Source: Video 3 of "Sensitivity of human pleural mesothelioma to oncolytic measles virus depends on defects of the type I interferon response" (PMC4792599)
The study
The authors expose human malignant pleural mesothelioma cell lines, established from patients' pleural effusions, and some healthy primary human cells to the attenuated Schwarz vaccine strain of measles virus, and compare infection, viral replication and cell survival.

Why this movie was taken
It is one of a set filming individual cell lines after infection. If it is Video 3, the cells are the tumour line Meso150; this is not certain, as no cell name is printed. Cells were seeded a day earlier and exposed to measles virus encoding enhanced green fluorescent protein at a multiplicity of infection of 1. Grey is transmitted light showing all cells; green is the protein made from the viral genome, so it reports viral gene expression in a cell. Single panel, 10x objective, no scale bar. The printed clock runs from 00:00 to 004:16:30, read as 4 days 16 h 30 min; 226 frames, about 30 min apart.

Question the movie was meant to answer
Does the virus express its genes in these cells, in how many and when, and what happens over time to green and non-green cells?

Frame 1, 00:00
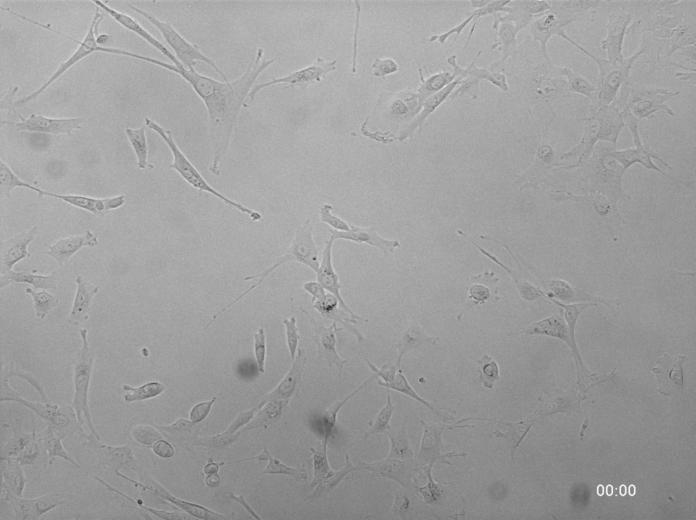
These are probably Meso150 cells, a human pleural mesothelioma line, attached to the dish and now exposed to vaccine measles virus. Many are spindle-shaped or branched, with long thin processes and ruffled tips, as expected of adherent, migratory tumour cells. They are subconfluent: some touch in loose clusters, while wide gaps separate others. A few are compact or rounded, including a close pair that may have just divided, though one frame cannot show this.

In other mesothelioma lines, vaccine-type measles virus enters through CD46, which is raised on these cells, and does not rely on nectin-4 [PMC5609906]. H protein binds the receptor and F fuses the viral envelope with the cell membrane. The viral polymerase then transcribes the RNA genome in the cytoplasm, here including the GFP gene. Infected cells also display H and F, so they can fuse with neighbours into syncytia, and cell contact should therefore matter for spread. Interferon defences, often defective in tumour cells, can block this.

No cell shows detectable GFP, which fits the start of infection: even if virus has entered, reporter must still be transcribed, translated and matured. At one infectious unit per cell on average, random delivery would leave about a third without any. The film will test which cells express viral genes, and whether those cells fuse, survive or die compared with GFP-negative ones.

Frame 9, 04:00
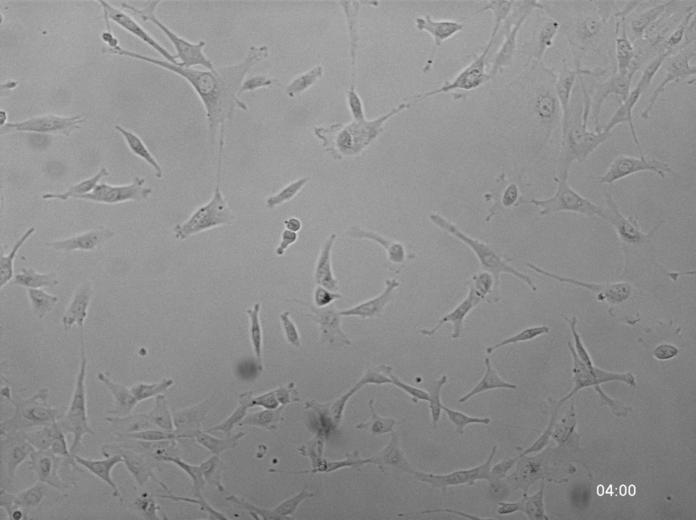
The cells are still behaving like a healthy, proliferating tumour culture: they crawl and divide, and none yet shows detectable GFP. In the central cluster, a spindle-shaped cell retracts and rounds by 01:30, is a pair by 02:00, and its daughters are probably already re-spreading by 02:30. A neighbour with a long process rounds by 03:30 and is a small pair at 04:00. Similar rounding followed by pairing near the top and in the lower cluster suggests further divisions, so rounding here mostly means mitosis, not death.

Other cells change shape and position within an hour or two, with ruffled fronts and thin trailing processes, which implies active actin protrusion and rear retraction. This keeps remaking contacts, but I see no clear fusion.

The silence is expected: in other measles infections, reporter usually takes many hours to accumulate. Entry and early transcription may be under way unseen; if so, dividing cells could pass cytoplasmic viral RNA to both daughters.

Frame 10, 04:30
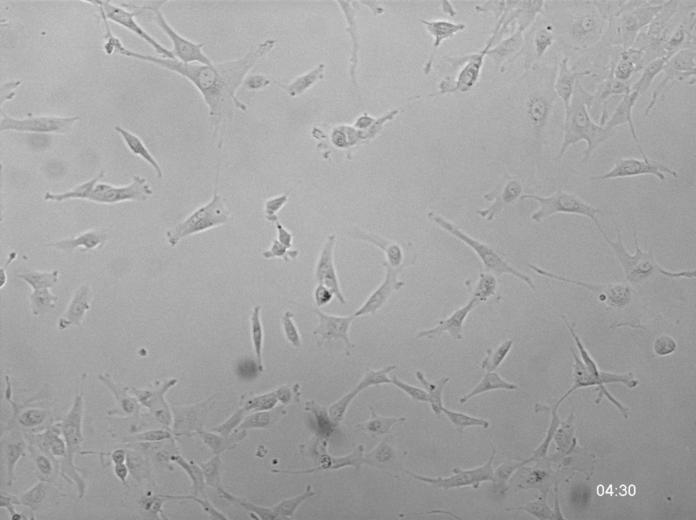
The mesothelioma cells keep dividing and crawling, still with no detectable GFP. The small rounded pair in the central cluster has already flattened into two angular cells with short new protrusions. Daughters that re-attach within about half an hour fit completed division and argue against death. A compact pair newly visible in the lower-left cluster, and the isolated cell at the right edge that is now smooth and round, may be further cells in or near mitosis.

Above the central cluster, a broadly spread cell pulls in its margin, leaving ragged tips behind, and its long bridge to a neighbour thins to a faint strand as that neighbour also shortens. Actomyosin contraction outpacing adhesion probably drives this, either as retraction during migration or as pre-mitotic rounding. The small cell beside it now lies against its body, but their outlines remain distinct, so this is contact rather than evident fusion. Nothing here yet points to a viral effect.

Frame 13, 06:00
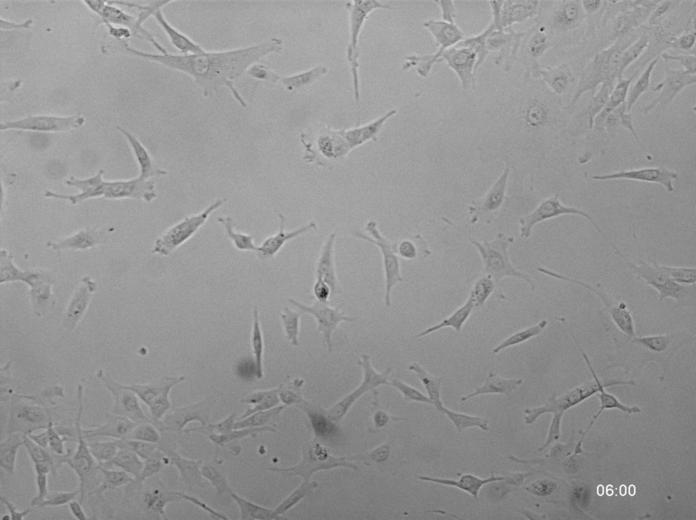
The cells are still crawling and remaking contacts, and none shows detectable GFP at six hours. In the central cluster, the two probable sisters swing into new positions, then extend processes in opposite directions while keeping a narrow contact. This is renewed spreading and polarisation after division, probably driven by actin protrusion.

Above them, the broad cell's bridge to its neighbour is gone by 05:00. Both cells then stay spread: the neighbour, compact at 04:30, has flattened into a triangular shape among other cells by 06:00. That favours migratory retraction over the pre-mitotic rounding I suggested. Likewise, the round cell at the right edge elongates against a neighbour and re-spreads with no visible division, so its rounding was reversible and not clear evidence of mitosis.

Near the left edge, a spindle-shaped cell reaches a neighbour by 05:30 and stays touching it. Such meetings could later let infected cells fuse, but I see no convincing fusion. Missing GFP means only that viral expression is undetected, not that virus has failed to enter.

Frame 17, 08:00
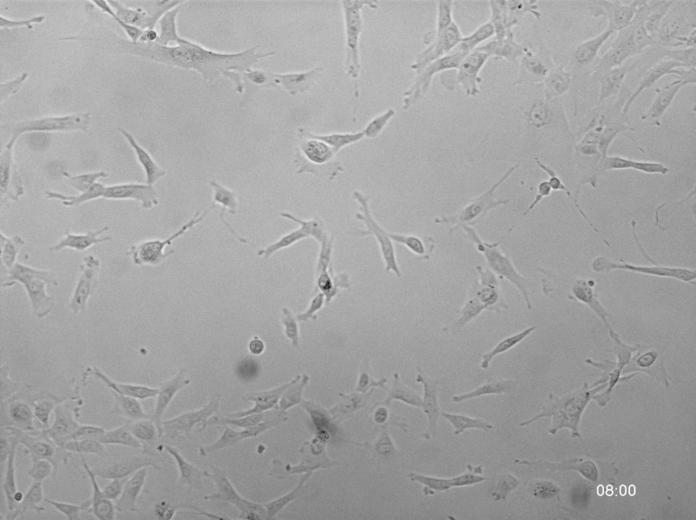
The culture is still proliferating vigorously, with no detectable GFP in any cell at eight hours. Below the granular cell in the central cluster, a branched cell pulls in by 07:00, becomes two small round cells by 07:30, and its probable daughters are re-spreading by 08:00. The spindle-shaped cell near the bottom edge and one near the right edge follow the same course, and a long-tailed cell right of centre goes from round to a pair with thin processes. Such quick rounding, pairing and re-attachment fits mitosis, not viral killing. An isolated slender cell left of centre rounds only in the last half hour, so its fate is open.

The earlier sister cells now separate fully. One briefly touches the spindle-shaped cell on its left, then leaves, trailing a thin process; the other joins the granular cell. The left neighbour contracts toward its body. Contacts can thus last under an hour without visible fusion, perhaps because little H and F has yet reached the surface.

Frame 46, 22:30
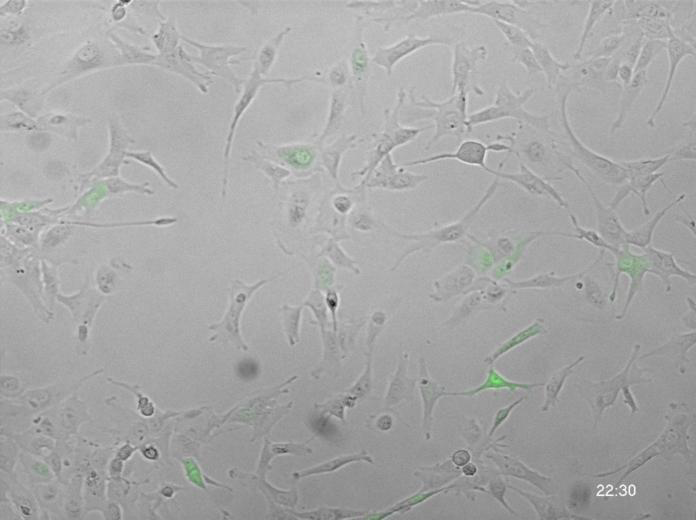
The virus is now expressing its genes in a minority of the cells. GFP first becomes detectable at about 14:00, in the lower-left cluster, appears in several scattered cells by 17:30, and is visible in roughly a dozen by 22:30, with the star-shaped cell right of centre brightest. Translated reporter has probably crossed the detection threshold as viral transcription and genome replication amplify its mRNA. The spread in onset and brightness could reflect different entry times, virus doses or antiviral responses. If every infectious unit had delivered, about two-thirds of cells would be infected, so many may be silent, below threshold or resistant.

Most GFP-positive cells remain attached and spread, often touching negative neighbours. Two adjacent positive cells near the centre at 17:30 could be infected sisters. One rounds into a compact body against its flat neighbour by 18:00, stretches at 19:30, and by 20:00 the two can no longer be told apart; a single compact positive body remains at 22:30. They do not move apart, so this is either fusion or one cell lying over the other. Meanwhile the culture grows denser and rounded pairs still appear. The slender cell that rounded at 08:00 becomes a pair by 10:30, so it probably divided.

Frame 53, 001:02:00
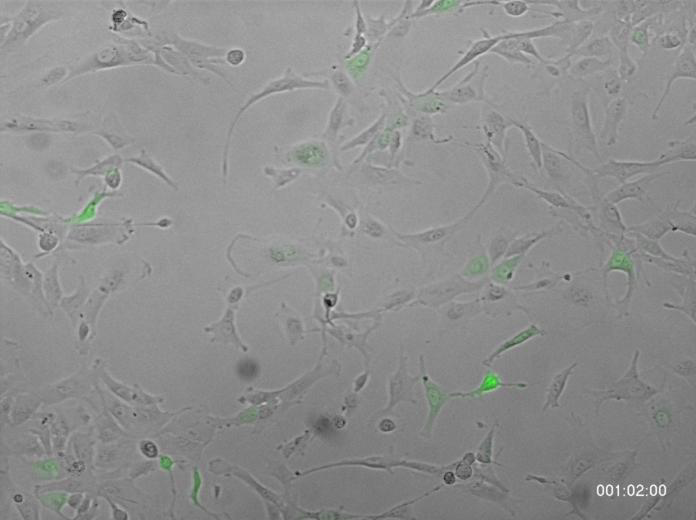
Viral gene expression is spreading through the culture while infected cells stay alive and can still divide. GFP now marks roughly twenty cells, including newly positive broad cells near the centre and right edge. The clearest event is in the lower-left cluster: a GFP-positive cell becomes two compact bodies by 23:00, and two separate, elongated positive cells lie there by 24:00. It probably divided and passed viral RNA and reporter to both daughters, so early expression does not block mitosis.

The brightest cell draws its star-shaped body into a compact mass while keeping thin processes. This concentrates its GFP, so contraction as well as synthesis may raise its brightness. The neighbour touching one process turns faintly positive by about 24:00 and is clear by 26:00. A small fusion pore could pass virus or GFP, but its own infection reaching threshold is equally possible; their bodies remain distinct.

A large GFP-negative cell rounds by 23:30 and breaks into blebbing lobes at 24:00. By 25:30 the lobes are flattening again and no corpse remains, so a violently blebbing division is likelier than death.

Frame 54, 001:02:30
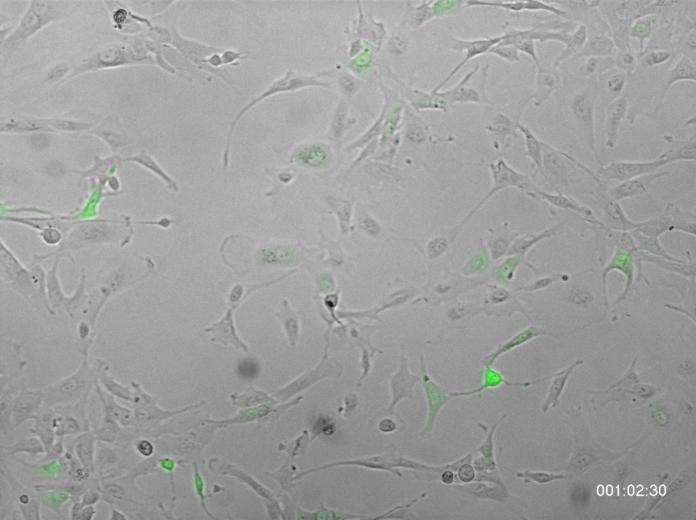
Infected cells are meeting one another, but I see no fusion. The brightest GFP-positive cell, still compact, is now touched from above by a positive spindle-shaped cell whose lower end has crossed the small gap between them, while its thin process still reaches the positive neighbour on its left. All three keep distinct bodies and clearly unequal GFP. Soluble GFP should mix within minutes through a wide cytoplasmic opening, so the lasting difference across the older bridge argues against full fusion there; a tiny or intermittent pore remains possible. If H and F are on these surfaces, the new contact is a place to watch for a syncytium.

GFP-negative cells still proliferate: the round cell at upper left is now a close pair with fine processes, most likely daughters. The number of GFP-positive cells is essentially unchanged, as expected for half an hour of gradual accumulation.

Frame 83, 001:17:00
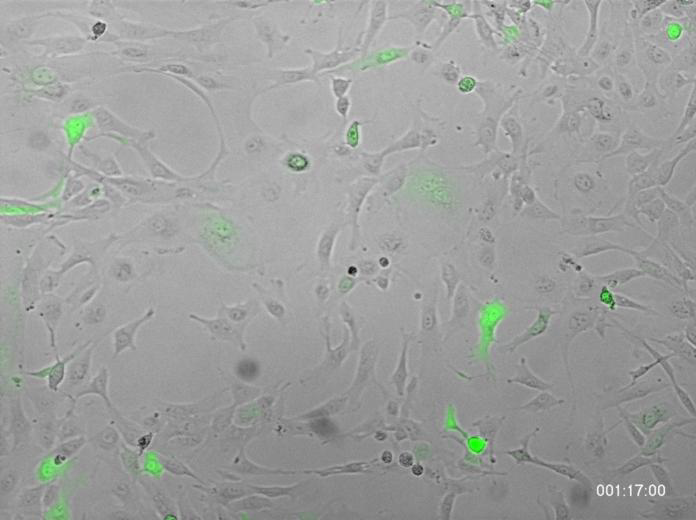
Viral expression is intensifying, and GFP has probably passed directly between cells. In the left cluster a round GFP-negative cell becomes bright within one half-hour at 05:00, while the positive cell touching it loses about 40% of its signal. That is too abrupt for new viral synthesis and fits a cytoplasmic opening between them, perhaps made by H and F, although the two bodies stay distinct.

The bridge between the brightest cell and its left neighbour is gone by 05:00. The neighbour becomes compact and very bright only by about 07:00, favouring its own viral expression, concentrated by contraction. The two come close again by 12:00, then separate, and the upper one has re-spread by 17:00. Compaction can thus be reversible, and repeated contact has not visibly fused them.

The once star-shaped positive cell near the right edge fares worse: it collapses by 13:00 into a dark, granular body and has not recovered by 17:00. This is probably the first death of a clearly GFP-positive cell, although one cell cannot prove viral killing.

A broad cell above centre turns positive by 10:00. GFP-negative cells still crowd the culture, but some round bodies at its lower edge stay rounded for over twelve hours and darken, suggesting death rather than mitosis.

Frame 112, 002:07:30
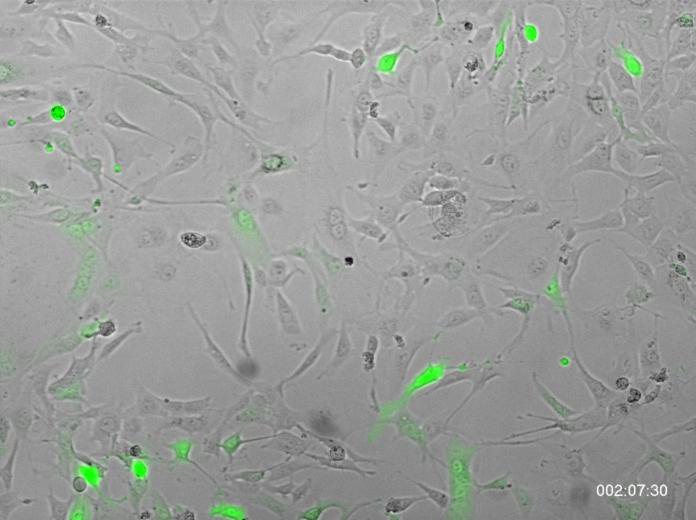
Infected cells are now fusing with their neighbours, and some are dying. Near the left edge, adjoining GFP-negative cells have sharp borders at 00:30 that fade by 01:30; at 02:00 several turn GFP-positive together, within one half-hour, in continuity with a dim positive cell beside them. By 04:30 more cells below have joined, giving one evenly dim area with a row of nuclei. Viral synthesis would hardly switch on so synchronously, so this is most likely a growing syncytium formed through H and F.

Toward the lower right, the long-compact bright cell dims at 02:30 just as a flat negative neighbour, nucleus already visible, lights up. The GFP-positive area doubles while its summed signal barely changes, and by 03:00 two nuclei share that cytoplasm: fusion again.

The broad positive cell above centre loses all its GFP between 17:30 and 18:00, leaving two condensed nuclei. Another broad one, left of centre, contracts by 23:00, turns granular, and loses its GFP between 05:30 and 06:30. Probably the plasma membrane ruptures and soluble GFP leaks out, so counting positive cells now underestimates infection. Near the left edge an elongated positive cell is beaded by 20:00, and a positive neighbour is round by 02:00. The migrating bright cell sheds a rounded fragment from a thin process. Many GFP-negative cells remain spread and intact.

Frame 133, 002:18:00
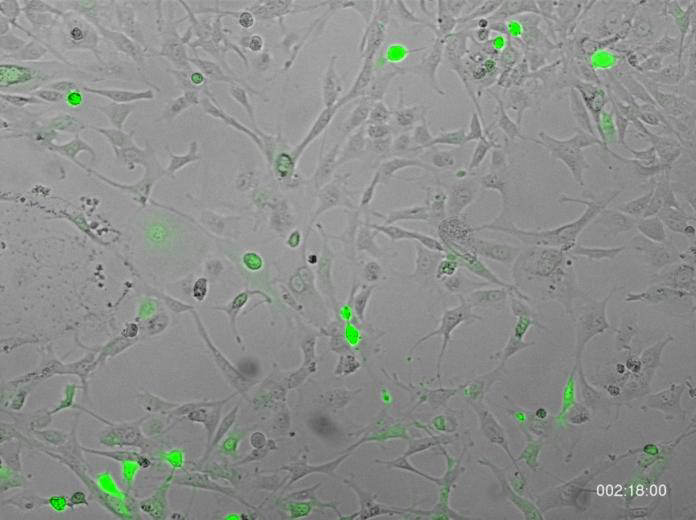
A whole syncytium now dies at once. Until 16:00 the large, dim GFP-positive area at the left edge holds many nuclei in one sheet; between 16:00 and 16:30 its GFP vanishes throughout, baring about eight round nuclei that have condensed into dark bodies by 17:00. A flat area edged with granules remains. Simultaneous loss fits one shared cytoplasm bounded by one membrane that ruptured. A slender and a broad positive cell right beside it keep their GFP, so they were separate cells.

Other infected cells lose their grip on the dish. Three strongly positive cells toward the upper right round up by about 11:00–13:00 and stay round and bright to 18:00, far longer than the earlier divisions took, so their membranes probably still hold GFP. Left of centre, the broad positive cell also shrinks to a compact oval, separate from the slender cell below it.

The bright migrating cell shows that infection did not immediately stop motility. It reverses direction, extending a broad front toward the upper left by 13:00 while its rear thins and sheds a GFP-filled fragment. By 16:00 the front has collapsed and the cell is two joined round bodies, unchanged at 18:00. Fragmentation is likelier than division, as the bodies are unequal and do not re-spread. Many GFP-negative cells remain spread.

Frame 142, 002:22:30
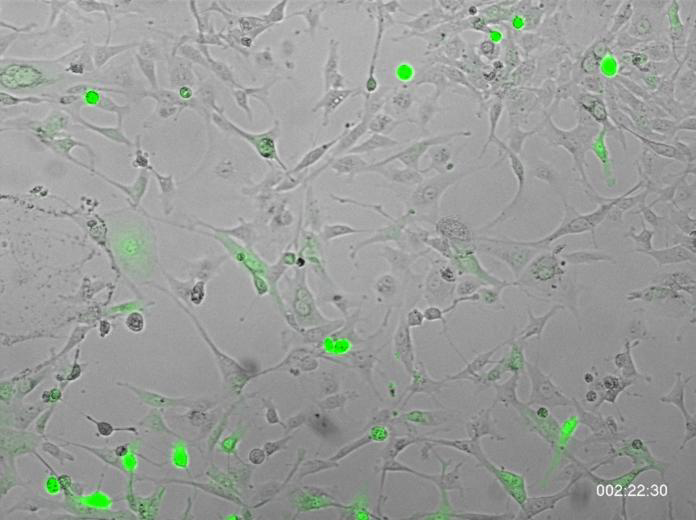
Infected cells are now behaving in two ways: some stay contracted, while others hold or regain a spread shape. Left of centre, the compact GFP-positive oval shrinks from about 20:00. By 22:00 a longer, spread positive cell occupies its place, with a small round body on or inside it and the slender cell against it. Either the oval re-spread, or its cytoplasm merged with the faintly positive cell already beneath it. The second would be cell fusion through H and F, but overlapping cells hide the membranes, so I cannot choose. Either way, compaction there was not a final loss of adhesion.

The rounded upper-right cells remain round and bright, and the migrating cell's two bodies only rotate, still probably fragments. In the lower-left group, positive cells draw in further, suggesting more adhesion loss.

Several spread cells toward the lower right show clearer GFP, consistent with later infection or slower viral expression. Many GFP-negative cells still stretch and change contacts, so killing remains far from complete.

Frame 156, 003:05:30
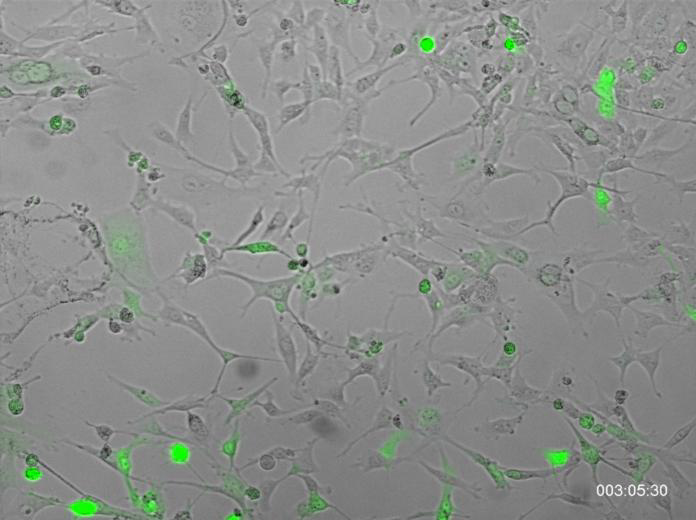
Infected cells die one after another, while GFP-negative neighbours stay spread and still divide. The former migrating cell's two bodies stay bright until about 02:00, then lose most of their GFP by 03:00 and break into dim beads by 05:30. Hours of contraction followed by rapid dimming suggest late membrane failure. A spindle-shaped cell that had touched these bodies is GFP-negative at 00:00 but clearly positive at 01:00; it beads by 02:00 and is a small sphere by 03:00. Such sudden gain suggests GFP passed to it from them, perhaps through a fusion pore, with death soon after. Near the centre another positive cell is a sphere by 04:30, probably apoptosis-like shrinkage. The round positive cell near the upper left also dims and turns granular from about 02:00.

The bright upper-right cell, round for about half a day, changes differently. Faint GFP appears in spread cytoplasm just below it at 02:30, the two join by 03:30, and one evenly bright patch lies there by 05:30. Either it re-spread or it fused with infected cells there; overlap hides the membranes. The bright lower-right cell rounds by 01:00, re-spreads by 03:00 and compacts again.

A pale rounded pair beside the dying fragments at 04:30 is gone by 05:30, probably re-spread daughters.

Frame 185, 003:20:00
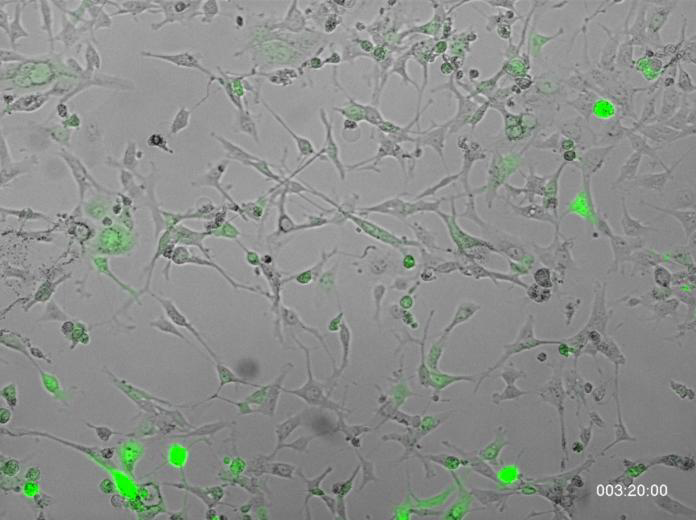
The infected cells keep contracting, and re-spreading often proves temporary. The bright upper-right patch draws together from about 09:30, rounds up by 15:00 and stays round to 20:00. The bright lower-right cell elongates by 08:00, shortens around 12:00, stretches again by 14:30 and is compact from 15:30. In the lower-left group, a broad, faintly positive cell pulls back abruptly at 16:30 into compact, brighter bodies. Such cycles suggest that actin and adhesions still work while viral products accumulate. The round cell near the top instead dims from about 18:00 and has lost its brightness by 20:00, probably through leakage as it dies.

Damage is not confined to bright cells. Right of centre, a ring-like, perhaps vacuolated cell with only faint GFP shrinks to a dark granular mass by 17:30. The broad, dim positive cell on the left draws in late. A very broad cell at the top crawls inward and becomes faintly positive, from late infection or perhaps by joining infected cells, but I saw no merger here.

Many weakly positive or GFP-negative cells still spread and migrate. One carries a small GFP-positive sphere, probably an adhering dead remnant; engulfment is possible but not shown.

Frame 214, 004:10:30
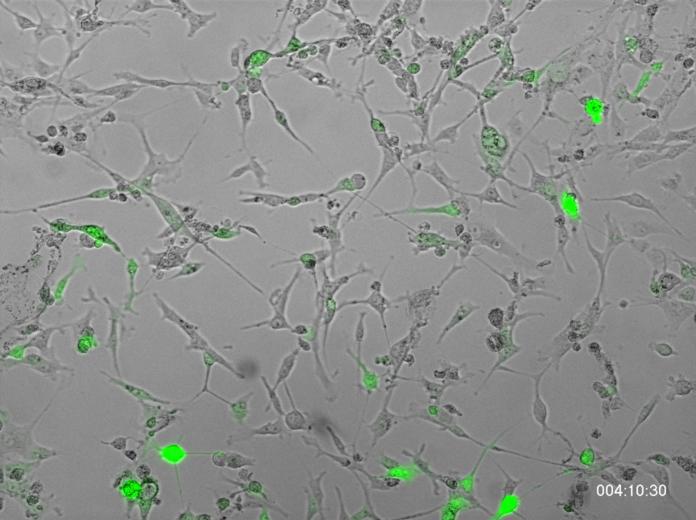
Contraction now dominates, even among broad, weakly infected cells, and the culture is thinning. The very broad, faintly GFP-positive cell at the top draws into a compact, brighter body by 05:30. The one at upper left narrows and brightens by 02:00–03:00, then loses nearly all its GFP between 05:30 and 06:00, together with the small body on its process, leaving a dark granular mass. One membrane failure emptying both fits a shared cytoplasm. Before that, retraction thickened the cytoplasm and so concentrated GFP, meaning brightness need not indicate new viral synthesis. Such large cells could be contracting syncytia, but I saw none of them form.

The broad positive cell on the left rounds by 01:00, re-spreads by 05:30–08:00, then becomes a compact, elongated body, so its adhesion fails only intermittently.

In the lower-left group, the long bright cell rounds by 01:00, then shrinks and dims to an irregular remnant, probably dying. Its bright neighbour survives and touches a cell on its right through a thin process, with no evident GFP filling that cell. The bright upper-right cell, round for hours, turns ragged by 10:30, perhaps beginning to break up. Many weakly positive or GFP-negative cells remain spread and migratory.

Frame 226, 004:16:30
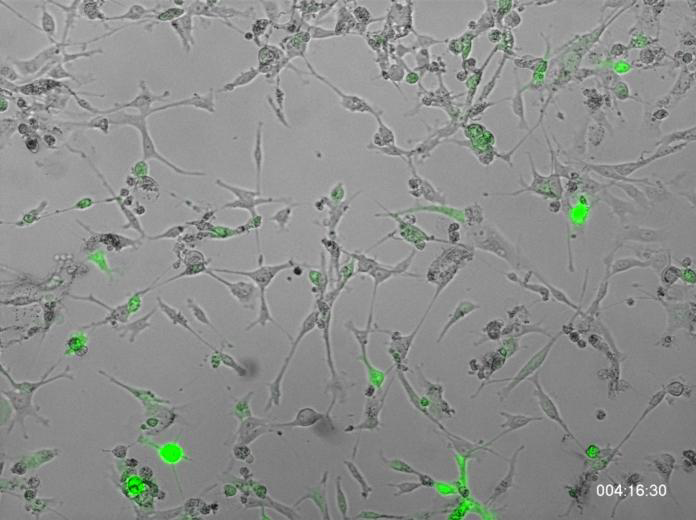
Infected cells are now crossing from contraction into membrane failure, each abruptly. The ragged upper-right cell, after many hours of bright rounding, loses its GFP by 11:30 and leaves dark fragments, confirming the suspected break-up. The compact positive cell at the top and the positive body joined to it go dim together between 12:30 and 13:00. The left one contracts by 11:30, swells out GFP-filled blebs at 14:30 and is a dark granular remnant by 15:00. Loss within about half an hour is faster than halted synthesis would normally dim stable GFP, so leakage through ruptured membranes is likely.

The large vacuolated, weakly positive cell right of centre contracts into a lobed, granular body, probably dying while still holding GFP. At the lower edge, bright cells come into contact, but fusion there remains unresolved.

Other bright cells persist, and many GFP-negative or faint cells remain spread and motile. Over the movie, the virus expresses its genes in a minority of visible cells; some fuse with neighbours, and many die asynchronously. Ruptured cells lose GFP, so negative cells may include some infected ones.

